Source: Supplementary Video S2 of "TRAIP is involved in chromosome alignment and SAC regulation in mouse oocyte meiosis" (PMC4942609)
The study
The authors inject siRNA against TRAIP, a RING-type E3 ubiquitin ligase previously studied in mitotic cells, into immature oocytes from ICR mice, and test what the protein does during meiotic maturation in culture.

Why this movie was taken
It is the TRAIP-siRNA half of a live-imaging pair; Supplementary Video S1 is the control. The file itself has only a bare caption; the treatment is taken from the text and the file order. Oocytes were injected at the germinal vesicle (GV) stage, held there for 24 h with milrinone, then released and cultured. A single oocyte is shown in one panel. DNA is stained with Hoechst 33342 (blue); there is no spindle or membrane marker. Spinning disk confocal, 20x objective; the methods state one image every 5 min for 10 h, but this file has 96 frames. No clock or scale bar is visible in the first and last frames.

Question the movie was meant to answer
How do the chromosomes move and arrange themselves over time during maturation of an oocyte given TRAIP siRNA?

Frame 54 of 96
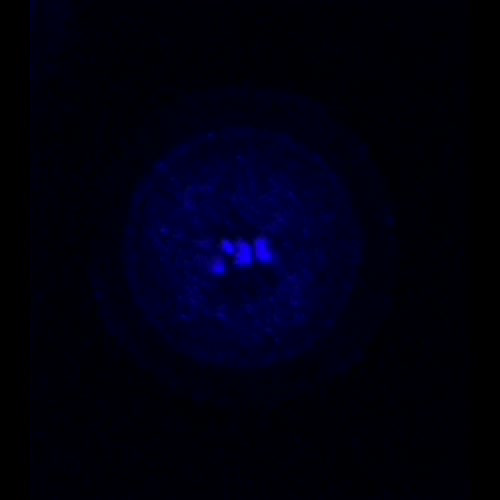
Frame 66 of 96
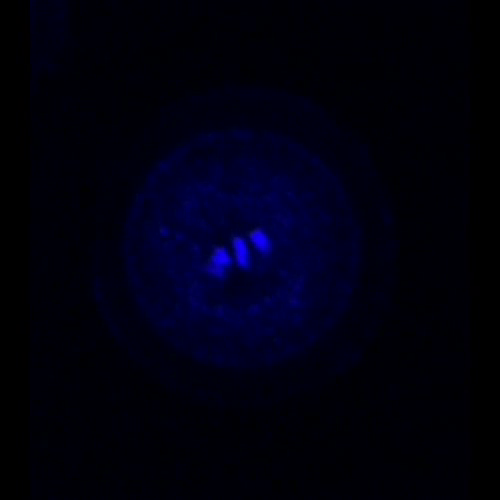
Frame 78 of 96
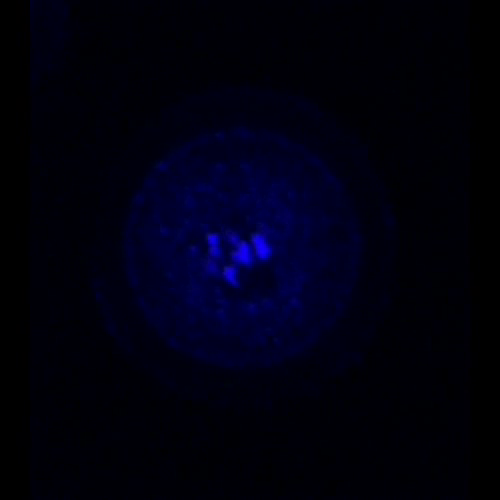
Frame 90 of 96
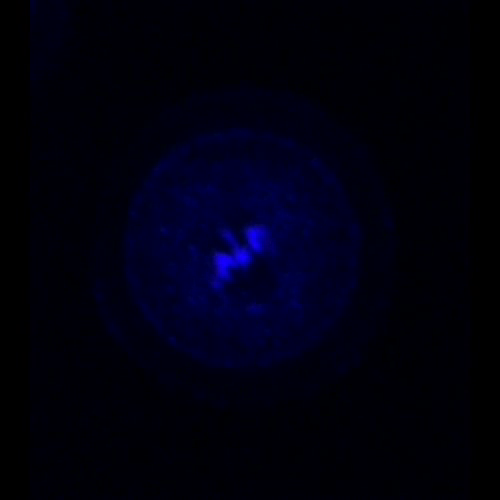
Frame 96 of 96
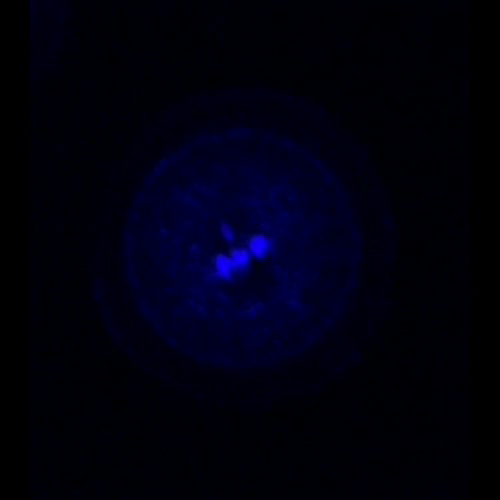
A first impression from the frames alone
Bivalents lose an ordered row and partly regain it. Seen: three parallel bars (62-66) break up at one end into beads and a slim rod (67-80), then regather into an oblique band (83-90). One end is rebuilt while the far bar keeps its place and tilt until about frame 83, so the disorder is local, not a shift of the whole oocyte. Known: mouse oocyte bivalents often correct attachments during prometaphase, so some reorientation is normal. Inference: a subset had unstable attachments, or one part of the spindle lost focus. According to the earlier notes, the control oocyte kept its row once formed. That is one oocyte against one, not matched in time from breakdown.

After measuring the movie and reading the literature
Chromosomes leave the row, then partly return
In the one TRAIP-siRNA mouse oocyte filmed, some chromosomes leave a forming row and mostly return, which the paper already reports as chromosomes dissociating from the plate, and a movie without spindle marker or depth cannot tell faulty attachment from ordinary late alignment or movement through focus.

The cause cannot be tested here: there are no z-stacks, no spindle or kinetochore marker, and one oocyte per condition. What follows is about 1 of 1 TRAIP-siRNA oocyte.

Its chromosomes first ring the nucleolus, collapse at about frames 22-24 and sort into a short row of three bars by 57-66. The first reader's observation holds in outline. From 67 the left end bends and splits, a slim rod appears below it, and at 77-79 upper and lower beads stand apart with a gap; by 83 they rejoin in an oblique band. The width-to-length ratio rises from about 0.35 to 0.63 at frame 78 and falls to about 0.37. The peak is there at three thresholds. The cytoplasm moves a pixel or less and its texture hardly changes during the event, so the disorder is local.

Several measurements weaken the picture. At the lowest threshold the starting row is already looser (up to 0.51) and the end is disordered again (0.55-0.60 in 92-96). The far bar shifts by up to 8 px and lengthens, so it is steadier than the other end rather than fixed. A dim mass lay beside the left bar before the break-up, and signal there jumps by a quarter in one frame. A rod remains off the band and is free by 96. Part of the event is probably movement through the focal plane; this is inference.

The control shows no pulse of this size at the middle threshold, but at the lowest it rises from about 0.30 to 0.48 at frame 69, and it has beads at its ends after 87. It started further along. If frames are 5 min apart, the event falls 3.5-5 h after ring collapse, and a published table gives about 4 h for congression in mouse meiosis I. Figure 6's 7:00 panel does not fit that interval well. Ordinary late alignment is as likely as a TRAIP effect.

The source paper already reports it: a subset of chromosomes dissociated from the equatorial plate, and Figure 6 shows this oocyte with arrows on the rod and beads and, unremarked, the regathered band. Spc24-depleted mouse oocytes are described in nearly the same terms. Only the partial return is undescribed. Whether relapse is commoner without TRAIP needs 3D tracking in many oocytes matched from envelope breakdown. The finding is real, already published and ordinary for this class of knockdown.

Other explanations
1. Mainly entry and exit from the focal plane or plate tilt. For: few of 20 bivalents resolved; dim mass before the break-up; 25% one-frame gain. Against: gap opens and closes between sharp beads over 76-83; no global focus change. About 30% as main cause; probably contributes. 
2. Normal correction unrelated to siRNA. For: timing; control has a low-threshold pulse at 67-70 and end beads. Against: smaller in the control (largest minor axis about 4.8% of oocyte diameter after frame 57, against 9.3% at frame 78 here); paper's fixed counts 58.7% vs 13.6% misaligned, scored at 14 h. About 40%, overlapping with 1. 
3. Local loss of spindle focus: no marker; the paper says spindles are unaffected. About 5-10%. 
4. Homologues of one bivalent separating: beads rejoin within about 4 frames, so two bivalents moving oppositely is likelier. About 5%. 
5. Oocyte drift, bleaching or splice: excluded by checks.

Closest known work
PMC4942609 (source, opened): same oocyte, same event, arrowed; only the return is unstated. PMC5342138 (Spc24 siRNA mouse oocytes, passages opened): nearest other paper; live imaging, 'Escape of chromosomes from the equatorial plate', reduced Mad2, misalignment; different gene, spindle labelled. PMC6680117 (passages opened): mouse meiosis II tracking, table giving about 4 h congression for meiosis I; no TRAIP. PMC12457643 (Kif11 haploinsufficiency, passages opened): oscillation and stretching differ between inner and outer plate; different cause. PMC5665484 (DNA damage in meiosis I, passages opened): no obvious morphometric changes in damaged oocytes, against damage alone as the cause. PMC12056248 (AURKA/HEC1, passages opened): HEC1 phosphorylation and alignment; no relapse passage found. PMC3655170 (CK1 alpha) seen only as a search result. What is left as new: the description of a partial, two-pulse return in one oocyte.

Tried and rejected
Drift, global defocus, bleaching, splice and the frame-53 flash as causes. A single-threshold artefact for the peak, though the return is threshold-dependent. Control drift registration is unreliable (jumps up to 8 px), so control rotation was not used. Signal conservation is weak because chromatin is clipped at 255, and the fixed-column thirds are coarse because the band rotates. The claim of a perfectly stable control row was dropped, as was the claim that the far bar stayed within 3 px.

